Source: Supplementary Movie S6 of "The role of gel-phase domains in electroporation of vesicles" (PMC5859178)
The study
The authors apply electric pulses to giant unilamellar vesicles (GUVs; artificial lipid vesicles, no cells) made of DPhPC (fluid-phase at room temperature), DPPC (gel-phase) or mixtures, and film how membrane composition affects the response.

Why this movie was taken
It is the example of a "domain-GUV", 80 mol% DPPC and 20 mol% DPhPC with visible phase separation; a companion movie shows a GUV of the same mixture without visible domains. The pulse is 500 µs, the first at 445 V/mm; pulse strength was raised stepwise in the experiments, so weaker pulses probably came before. After a title card, fluorescence mode (labelled "Scanning in z-direction", focus moving through the vesicle) is used before and after the pulse, and bright field during it. In fluorescence, DOPE-RhoB marks fluid-phase membrane bright; gel-phase domains are dark. In bright field, contrast comes from sucrose inside and glucose outside. Playback is sped up 2.2 times; original imaging was about 10 to 25 frames per second. Scale bar 10 µm. No clock is known; field direction is not stated.

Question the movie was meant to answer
How do the vesicle's shape, size, contrast and domains compare before, during and after the pulse?

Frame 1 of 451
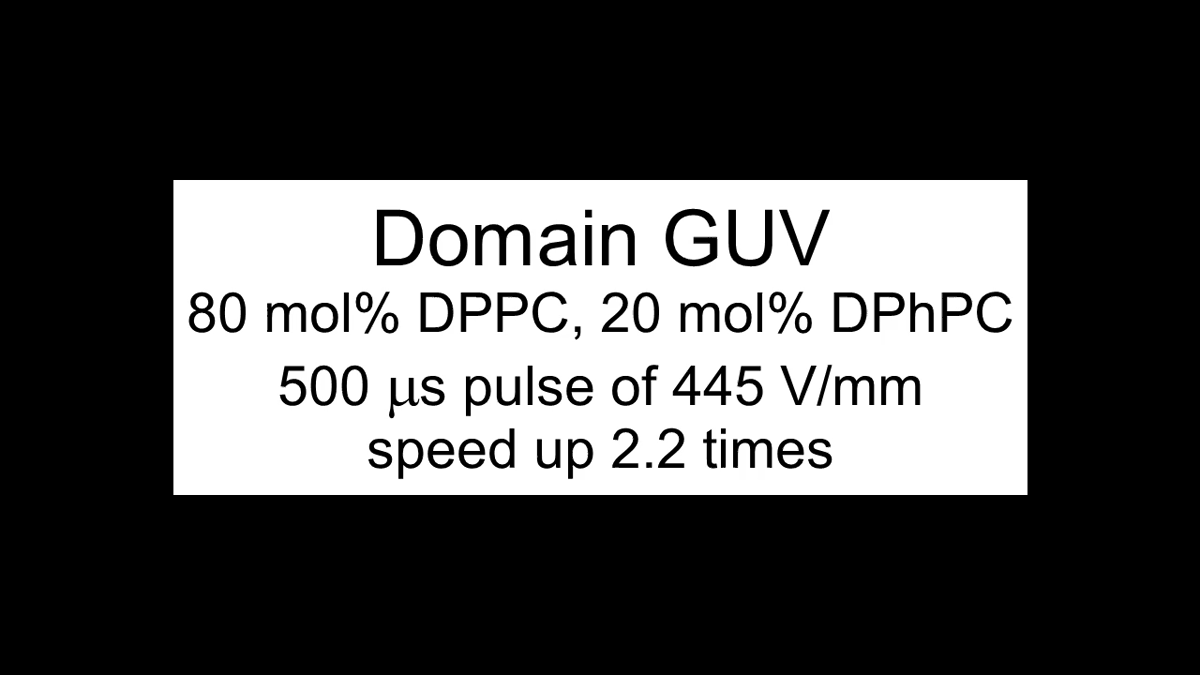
The system is a single giant vesicle, a lipid bilayer enclosing sucrose in a glucose bath, with no cytoskeleton or proteins, so any response must come from the lipids and the solutions. At room temperature DPPC's straight saturated chains pack into a stiff, viscous gel, while DPhPC's methyl-branched chains resist that packing and stay fluid. At 80:20 the two separate, so gel plates should make up much of this membrane, with DOPE-RhoB gathering in the fluid regions between them.

A field pulse charges the bilayer, most strongly at the poles facing the electrodes. Past a critical voltage, water-filled pores open. In other work, fluid vesicles stretch, may expel lipid and shrink, and close large pores within tens to hundreds of milliseconds as edge tension pulls the rims together. Gel membrane typically needs a higher voltage, deforms little, and may crack or reseal poorly. The experiment asks how a membrane combining both behaves: loss of bright-field contrast would report sucrose–glucose exchange through lasting pores, and the dye would show whether domains rearrange.

The vesicle is not yet visible; this title card gives only the composition and the 500 µs, 445 V/mm pulse. Its starting shape, size and domain pattern, including any effect of earlier weaker pulses, remain to be seen.

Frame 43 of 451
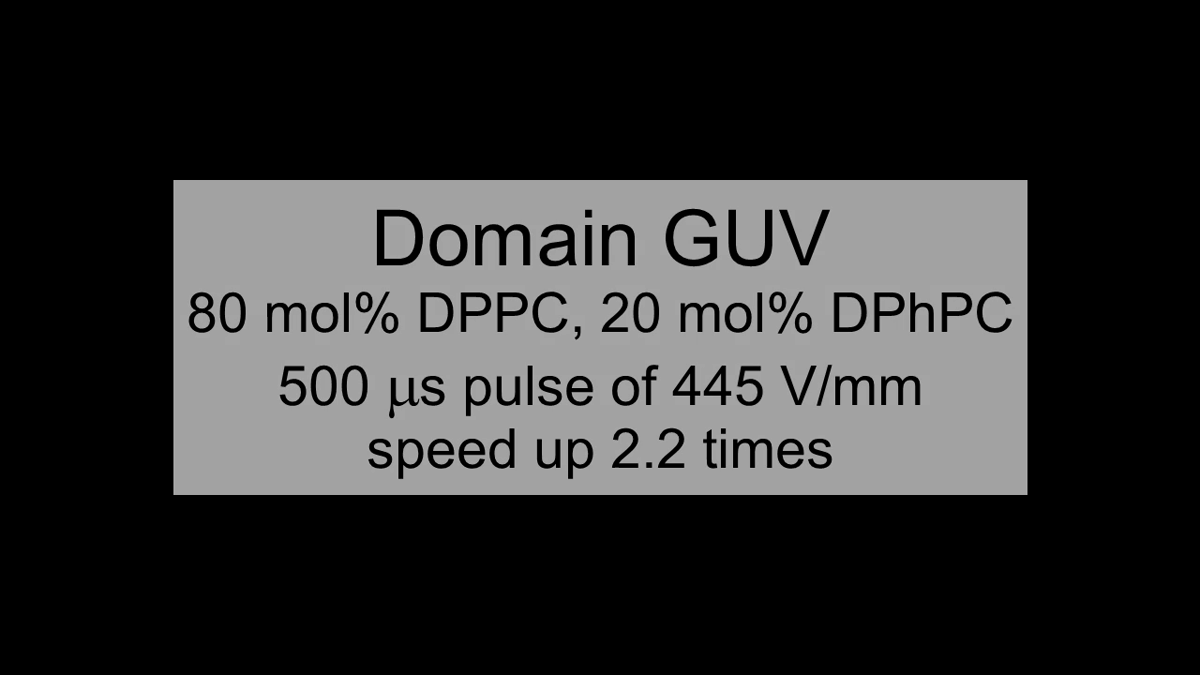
The vesicle has still not appeared: the title card is only fading out, so this interval says nothing about the membrane, its domains or its contents, and the pulse has not been shown.

What comes next should be the fluorescence scan before the pulse, which sets the baseline. Gel plates and fluid regions should show there as membrane lacking or holding DOPE-RhoB. Because the focus moves through the vesicle during that scan, a change in outline or domain pattern will at first mean a different level of the same membrane, not lipids rearranging. Only comparable levels before and after the pulse can show whether domains moved, cracked or were lost.

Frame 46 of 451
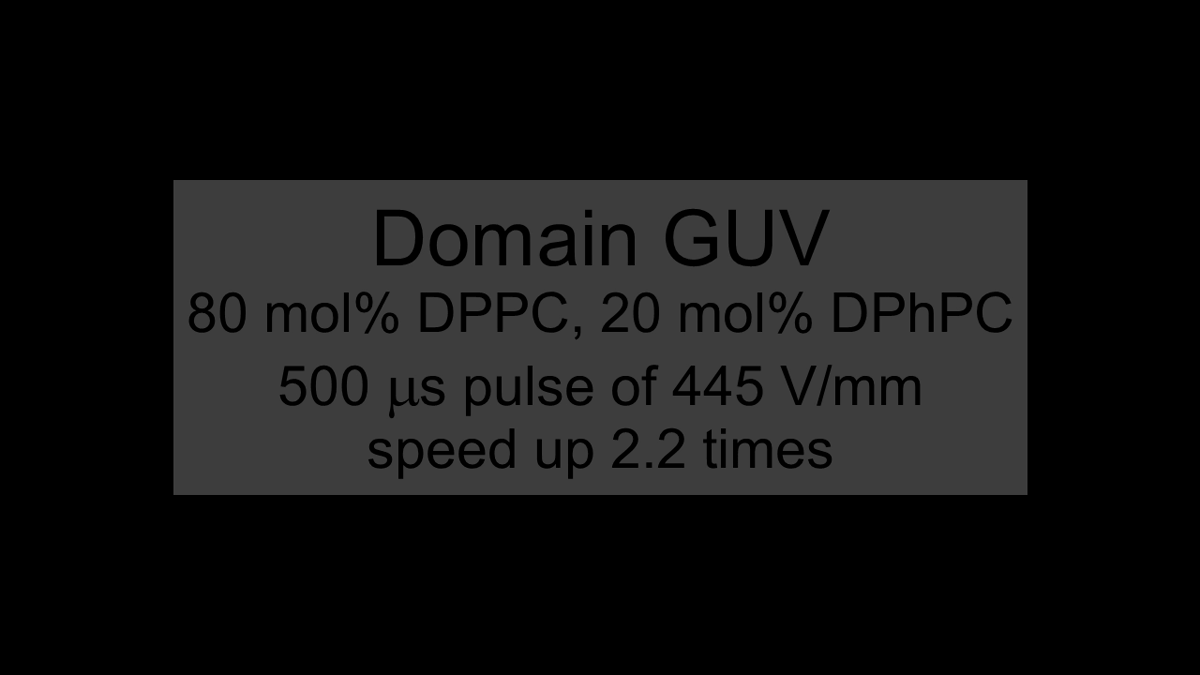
The vesicle is still out of view: only the title card continues to fade, so these frames carry no evidence about the membrane, its gel domains or the sugar solutions, and the darkening is an editing transition, not a loss of DOPE-RhoB signal or bright-field contrast.

One point of timing is worth having in mind before the membrane appears. The pulse lasts 500 µs, whereas the camera took a picture only about every 40 to 100 ms, so charging of the bilayer, pore opening and any stretching during the field itself will fall within or between single exposures. What the movie can record is the aftermath: pores or cracks that stay open, slow sucrose–glucose exchange, and lasting changes in shape, size or domain layout. An unchanged vesicle just after the pulse would therefore not prove that no pores had opened.

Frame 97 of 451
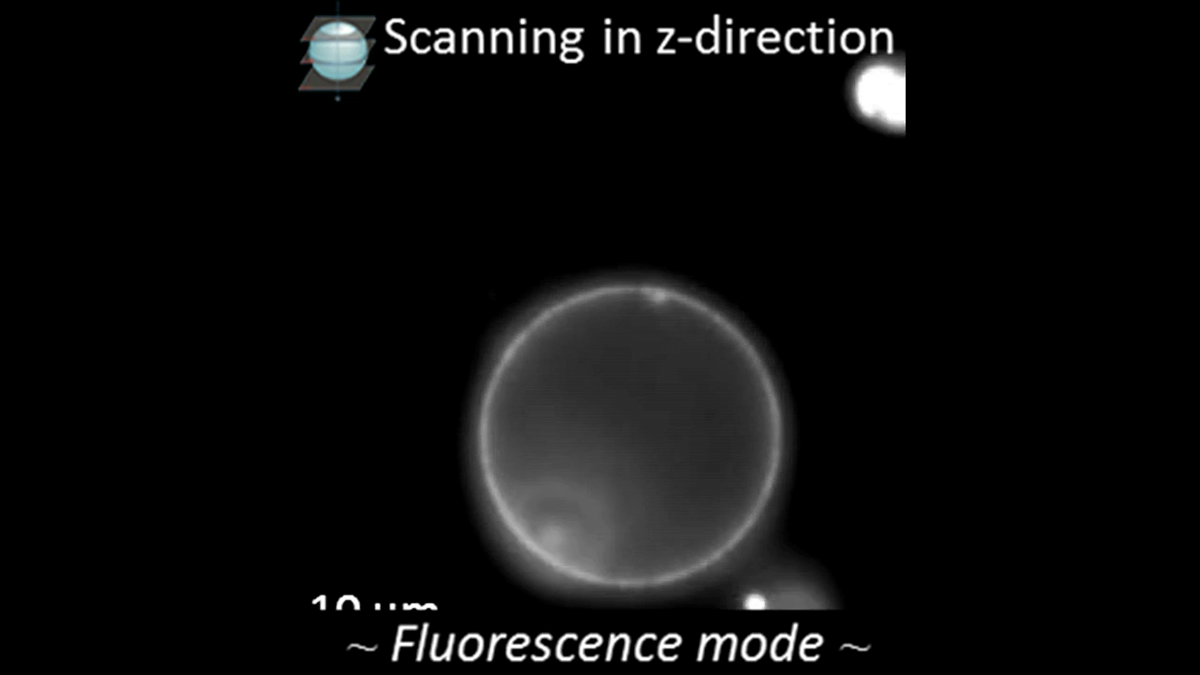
The vesicle is intact and close to spherical before the pulse, with a phase-separated membrane. Near the first cap, dark streaks, some long and nearly straight, cross the dye-bearing surface, as expected if DPPC-rich gel excludes DOPE-RhoB; stiff gel commonly forms angular or elongated domains rather than round ones. Contrary to my first note, the gel does not appear as broad plates: the streaks are narrow and the dye-bearing area is larger, though out-of-focus light may hide gel.

The vesicle is not swelling. Its round outline widens and then narrows slightly as the focus passes the equator and heads for the other cap. The equatorial rim looks nearly continuous, so small domains seen edge-on are probably blurred away, making the caps the better place to compare domains after the pulse.

Bright bodies beside the vesicle and small spots on its rim are probably lipid clumps or small vesicles. With no pulse yet shown, they are not evidence of lipid expelled by the field.

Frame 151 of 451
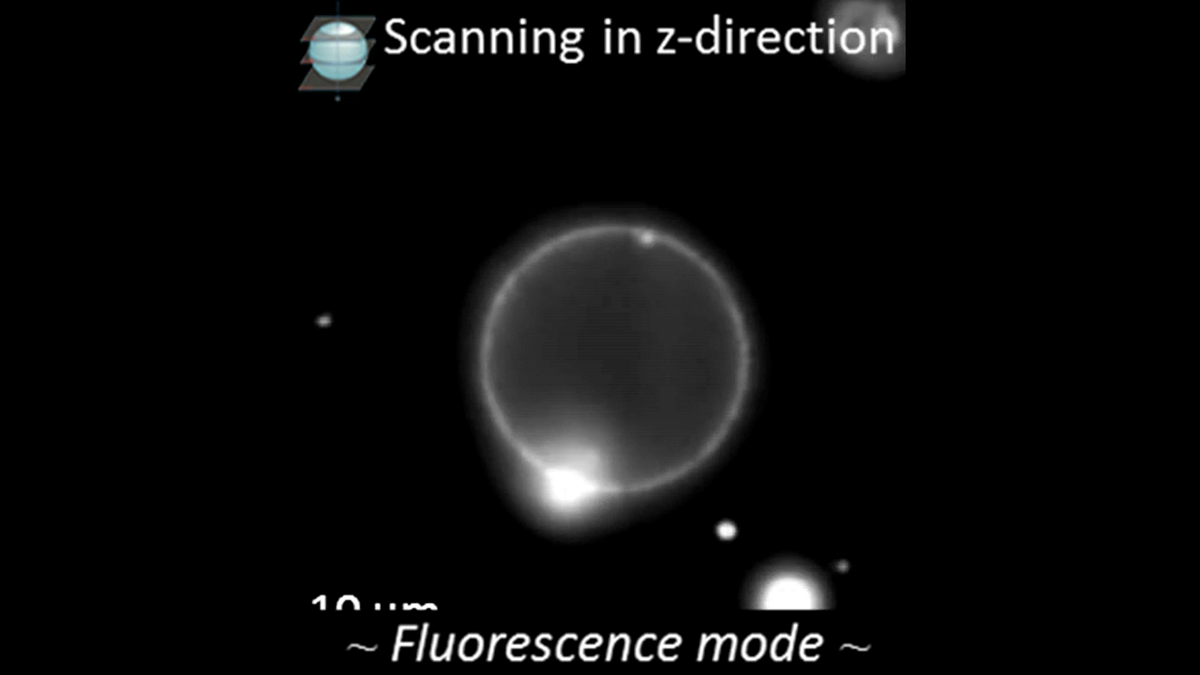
The vesicle stays intact, round and phase-separated, and its size is steady. The focus leaves through the second cap and then comes back, so the vanishing and regrowing outline is the scan, not collapse or swelling. At two similar levels, one before and one after the turn, the neighbouring lipid body is about equally blurred and the vesicle's outline about equally wide.

The second cap also carries narrow dark streaks, and just above it dark notches line the rim. Gel that excludes DOPE-RhoB is therefore present on both sides. These again look like narrow streaks rather than broad plates, perhaps because many DPPC nuclei grew at once, though blur hides the true gel area.

The very bright body sits close to this cap and is probably a dye-rich clump or many-layered vesicle. It drifts with the vesicle, but so does the rest of the scene, so it may be attached or only a neighbour. Both it and the rim spot were there before any pulse shown here, and neither is expelled lipid.

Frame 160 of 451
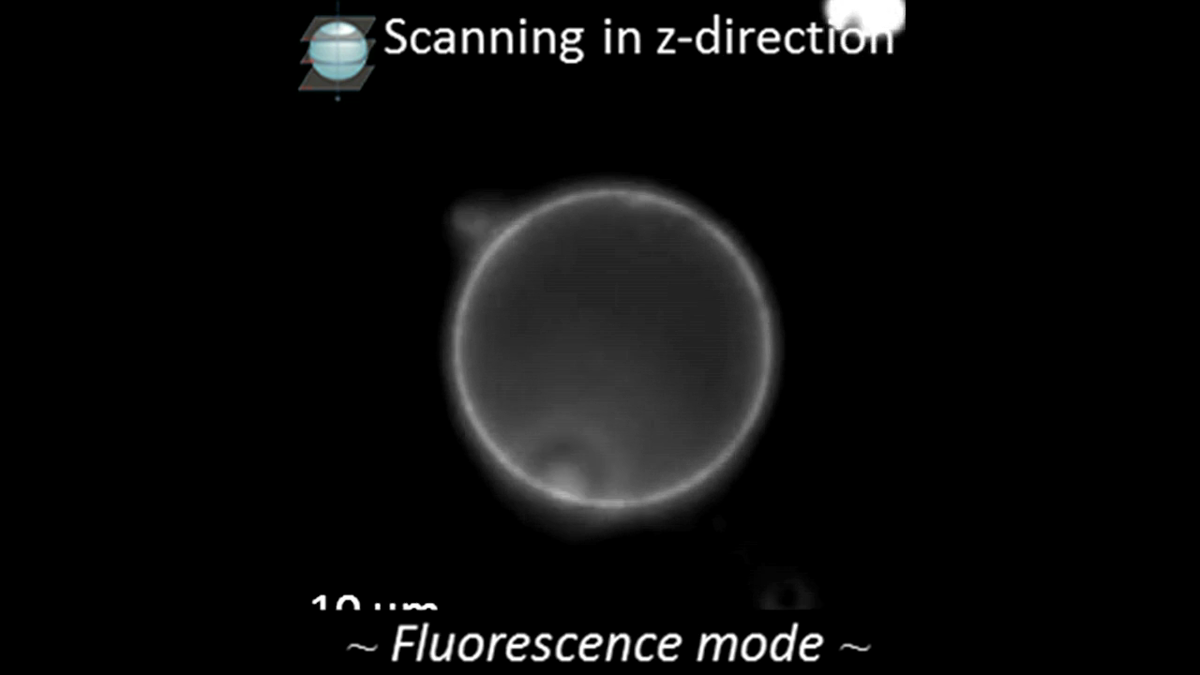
The vesicle keeps its closed, spherical shape while the focus climbs from near the second cap back toward the equator. Its outline widens by roughly a fifth, in the same steps in which the neighbouring lipid bodies blur or sharpen, so this is a wider level of one sphere. Real growth of that size would need about 40% more membrane area, whereas bilayers in other work rupture after stretching by only a few percent.

DOPE-RhoB now marks an almost unbroken rim. The fluid phase may therefore be connected between the gel streaks, although blur can hide narrow gel edges.

The rim spot stayed in place as the outline widened past it, so it probably sits on the inner side of the membrane, or on the wall below, as a small vesicle or lipid clump. The very bright body blurs into rings, placing it toward the second cap. Another faint body beside the rim is coming into focus; with no pulse yet shown, nothing suggests it is budding.

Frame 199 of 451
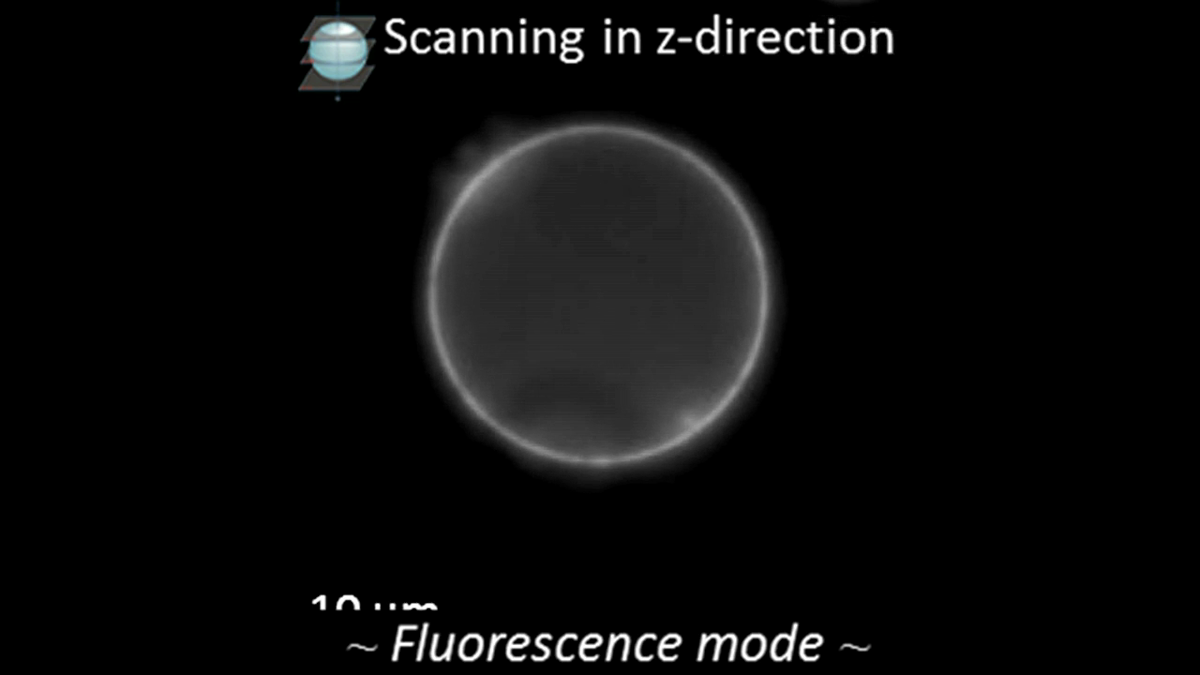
The vesicle remains closed, round and at rest, and the focus has now reached its equator. Its outline widens by another 6% or so, then holds steady through the second half of the interval, giving the baseline diameter for comparison after the pulse. Width and height match closely, without facets or flickering bulges. The membrane therefore probably has little slack, perhaps because DPPC lost area as it froze on cooling, so it could stretch only slightly before tension rises.

DOPE-RhoB still marks a nearly unbroken rim, with the gel-bearing caps out of focus. The faint body beside the rim sharpens into a compact, dye-rich particle, then blurs at a fixed distance from the vesicle, so it is a neighbour just below the equator, not a bud. Two small rim spots likewise pass through focus.

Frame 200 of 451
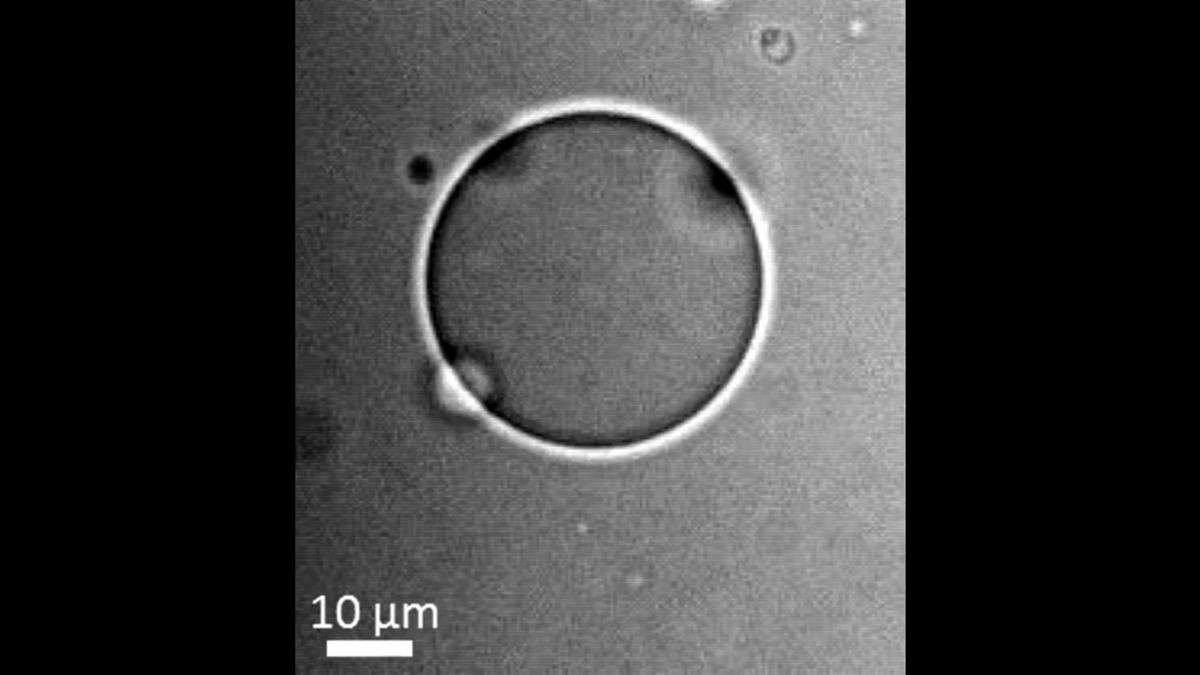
The vesicle is still sealed and spherical at the start of the bright-field recording, with no sign of a pulse yet. A crisp bright halo outside a dark inner edge runs around it, and its interior is darker than the bath. This fits a retained sucrose–glucose difference, so any weaker earlier pulses left no leak large enough to erase it.

The vesicle is about 39 µm across, close to its equatorial size in fluorescence, so switching modes did not coincide with a real size change. At that size, 445 V/mm could in principle drive a fully charged pole to roughly 13 V. Fluid bilayers typically break down near 1 V and gel ones at somewhat more, so pores should open before charging completes, if conductivity lets it charge within 500 µs.

Gel and fluid phases cannot be told apart without DOPE-RhoB. The lens-like body on the rim and the dark patches overlapping the vesicle's edge are probably small vesicles or lipid clumps, already present before the pulse is shown; whether the patches lie inside it or at another depth cannot be told yet.

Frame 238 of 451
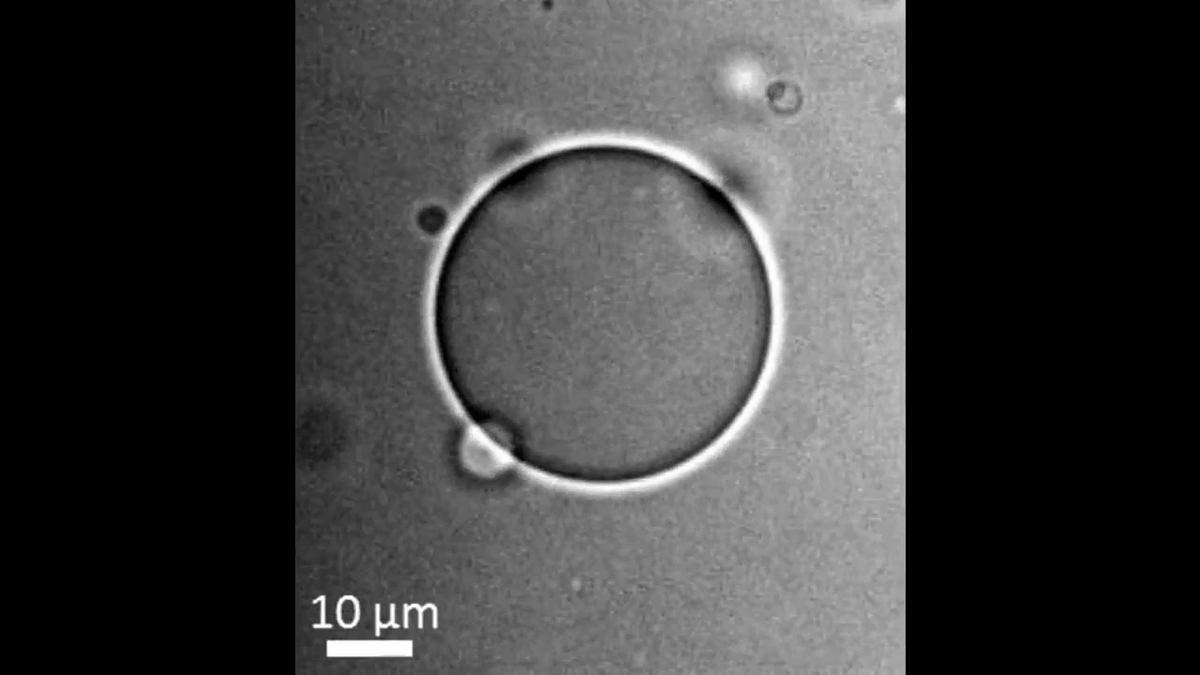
The vesicle is still waiting for its pulse: it stays sealed, round and about 39 µm across, and its interior remains darker than the bath behind an unbroken halo. Sucrose and glucose are therefore not exchanging noticeably, and the membrane shows no crack, facet or bulge.

The whole vesicle is carried sideways by about 4 µm, but several nearby particles travel farther in the same direction. This is slow flow in the chamber, not a field response. The sucrose-filled vesicle is denser than the glucose bath, so it probably rests near the bottom, where the flow is slower.

The lens-like body on the rim also runs ahead of the vesicle, so it is either sliding along the membrane or loose and passing by at another depth. The dark patches instead lag behind and now straddle the rim, so they probably lie above or below the vesicle, not inside it. If such bodies shift later, it need not mean lipid was expelled.

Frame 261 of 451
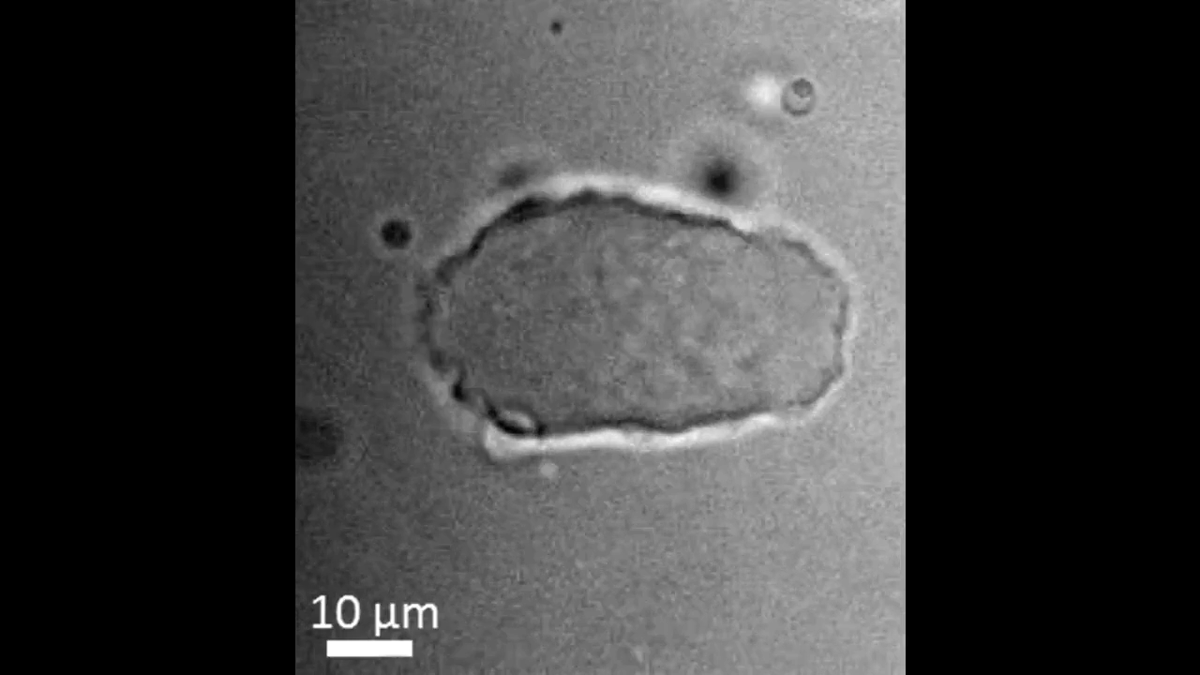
The pulse has struck: from one exposure to the next the vesicle is drawn out along the field, between the marked electrodes, from a 39 µm sphere to about 60 by 27 µm, and its surface is already wrinkled. During the pulse, electrical stress on the charged bilayer probably squeezes its flanks and pulls its poles. The label hold is one still image, so it shows no slow recovery. Afterwards the vesicle shortens to about 50 by 28 µm, with an angular outline and mottled surface.

If its cross-section is round, it has lost roughly a third of its volume. Yet its interior is still about as dark against the bath as before. Sucrose solution was therefore probably squeezed out whole, before much glucose mixed in, with the spare membrane crumpling and stiff gel keeping it creased.

The outer halo has faded at both poles, where the field charges the membrane most, while the flanks keep theirs. In other giant vesicles a broken halo marks a micrometre-sized pore (PMC8188222), so the poles may be porated, although strongly tilted membrane could look similar and no clear opening is resolved. My expectation that gel-rich membrane would deform little was wrong; lost volume lets it elongate without much stretching.

